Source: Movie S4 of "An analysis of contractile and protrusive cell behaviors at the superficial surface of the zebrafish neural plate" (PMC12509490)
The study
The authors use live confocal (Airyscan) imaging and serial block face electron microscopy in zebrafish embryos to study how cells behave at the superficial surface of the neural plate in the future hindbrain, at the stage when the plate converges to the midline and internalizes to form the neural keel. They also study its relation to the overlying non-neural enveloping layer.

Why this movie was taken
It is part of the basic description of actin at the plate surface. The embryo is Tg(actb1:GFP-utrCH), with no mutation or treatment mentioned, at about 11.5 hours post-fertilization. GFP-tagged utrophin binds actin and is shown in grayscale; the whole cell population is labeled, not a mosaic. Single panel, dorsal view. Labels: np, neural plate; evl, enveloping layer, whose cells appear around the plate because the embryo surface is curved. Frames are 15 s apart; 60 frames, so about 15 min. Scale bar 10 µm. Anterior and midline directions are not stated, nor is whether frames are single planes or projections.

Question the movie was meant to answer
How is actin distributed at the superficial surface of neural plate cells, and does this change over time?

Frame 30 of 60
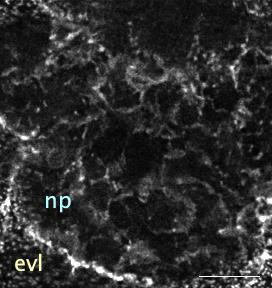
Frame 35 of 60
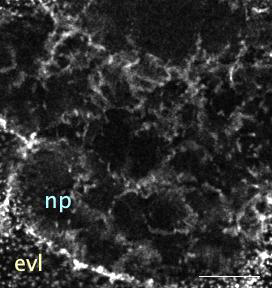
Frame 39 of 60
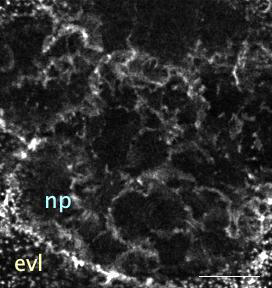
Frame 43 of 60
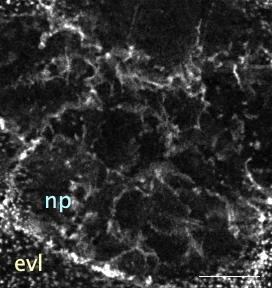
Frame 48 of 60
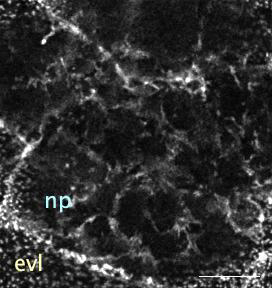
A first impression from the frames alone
One plate cell loses its exposed surface within about 5 min while adjoining surfaces stay large. Seen: the actin-poor surface narrows from nearly 50 to about 10 µm² (rough estimates), actin gathers into a triangular focus beside it, and the outline is then lost. Adjoining dark surfaces do not close in step. Established: in earlier work medial surfaces halve over about an hour, so this is much faster. Inference: a burst of constriction before internalization, or covering by neighbours. Caveat: enveloping layer puncta become more prominent over the same minutes, so a slightly rising focal plane cutting a domed cell could contribute.

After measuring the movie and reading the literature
One plate cell quickly loses its visible surface
In one living zebrafish embryo, one cell at the brain-forming surface loses about two thirds of its visible top in about four minutes, a pace the paper already shows for cells sinking in; this movie cannot show whether the cell squeezed itself, was covered by neighbours, or slipped out of focus.

What cannot be tested comes first: no depth, membrane or myosin signal exists for this cell, so the cause of its shrinkage is unknown. The claim covers one cell in one embryo.

The neural plate of the zebrafish hindbrain becomes a keel as single cells reduce their dorsal faces and sink. The first reader saw one cell do this quickly in an actin movie. The loss is in the pixels. With no lateral drift, its dark face falls from 77 to 28 µm² between frames 28 and 44, four minutes, and to 10 µm² by frame 52. Chords agree in course, and a ridge watershed, which counts the grey actin margin as cell, falls only from 71 to about 40. A slit remains to the end.

The contrast with neighbours is weaker than first described. The left cell loses 18% net over the same four minutes, but it first grows and then falls 38% from its peak in frames 36-44. The cell below fades late, with poor outlines.

The face does not close as an even ring. Lower and left walls advance about 2 µm while the right wall is still, and the lower actin band widens to frame 42 from a fixed outer edge. A neighbour's sheet sliding over would look like this; so would a thin section through a sloping shoulder.

Focus remains a live rival. Enveloping-layer signal rises, falls back while the target shrinks, and rises again; part of the border moves inward and part does not. Movie S6 shows that a cell's surface profile can be about half of its profile 1.2 µm deeper. Its surface profile falls too, but more slowly and with wide error, and the deeper one also drops late. I could not show that S6 is the same field.

The pace is not new. Fig 1G shows an internalizing cell shrinking to a small triangle between 2.5 and 7 minutes while neighbours remain, and Fig 4C plots losses of more than half within minutes. In the Cdh2 movie S2, 9 distinct events passed the same cut, about 3 of the 7 viewed being convincing. The one-hour halving quoted by the reader is a population mean. The Discussion already asks whether the cell contracts or neighbours close over it.

Verdict: fast loss confirmed, its contrast with neighbours only partly; mechanism cannot be told; event class in the source paper. What is left is a modest possibility that actin sheets cap this cell, which a mosaic membrane label with depth would test.

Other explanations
1. Focus rising through a domed cell as main cause: about 0.3. For: enveloping-layer corner signal 40 to 51 in frames 25-34; lower plate border at x=80 moves 266 to 257 px; left cell falls 38% in frames 36-44 and the cell below fades by 58; in S6 the same cell is about twice as large 1.2 µm deeper (frame 26: 85 against 186 µm²). Against: corner signal is back to about 43 by frames 43-46 while the target keeps shrinking, though it rises again to 51 at the end; border at x=100 hardly moves; left cell grows in frames 28-36 while the target shrinks.
2. Pure covering by neighbours: about 0.15. For: band widens from a fixed outer edge to frame 42. Against: a sloping wall in a thin section looks the same; every cell is labelled; in S6 the profile at -1.2 µm also drops late (about 180-200 to 122-131), so not only the top changes.
3. Oscillation pulse: below 0.1; paper amplitude 5-10%, period 2-3 min; no recovery by frame 60.
4. Enveloping-layer basal lamella: about 0.05; Fig 8A-D shows them at that layer's junctions, none is seen here.

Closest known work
Nearest: PMC12509490 (source; opened), same tissue, stage and pace with Cdh2-GFP outlines (Fig 1G, 4C); it does not show an actin time course of one shrinking cell. PMC6372647 (opened, passages only): medial cells shrink one by one and become 'lost from the imaging plane'; mean area halves over 60 min, a population mean that does not conflict with one cell at 4-5 min. PMC10659374 (opened, passages only): midline apical constriction with medial-apical myosin in zebrafish. PMC8995095: abstract opening only; lateral protrusions in chick neuroepithelium. Left as new: only the one-sided actin advance over one cell, mechanism untested.

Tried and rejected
Threshold flood leaked through faint walls. Watershed of left and right neighbours was unstable. Registering S6 to S4 for depth of this cell failed: best match 0.36, near S4 against itself 40 frames apart (0.32). My first version said S6 repeats the event and that the left cell does not shrink in step; jittered re-measurement gave wide ranges for S6 and a 38% fall of the left cell in frames 36-44, so both are narrowed. The S2 census is an unvalidated count except for the 7 events viewed. S8 (myosin) and S9 (membrane) not opened; they show other recordings and could not supply depth for this cell.

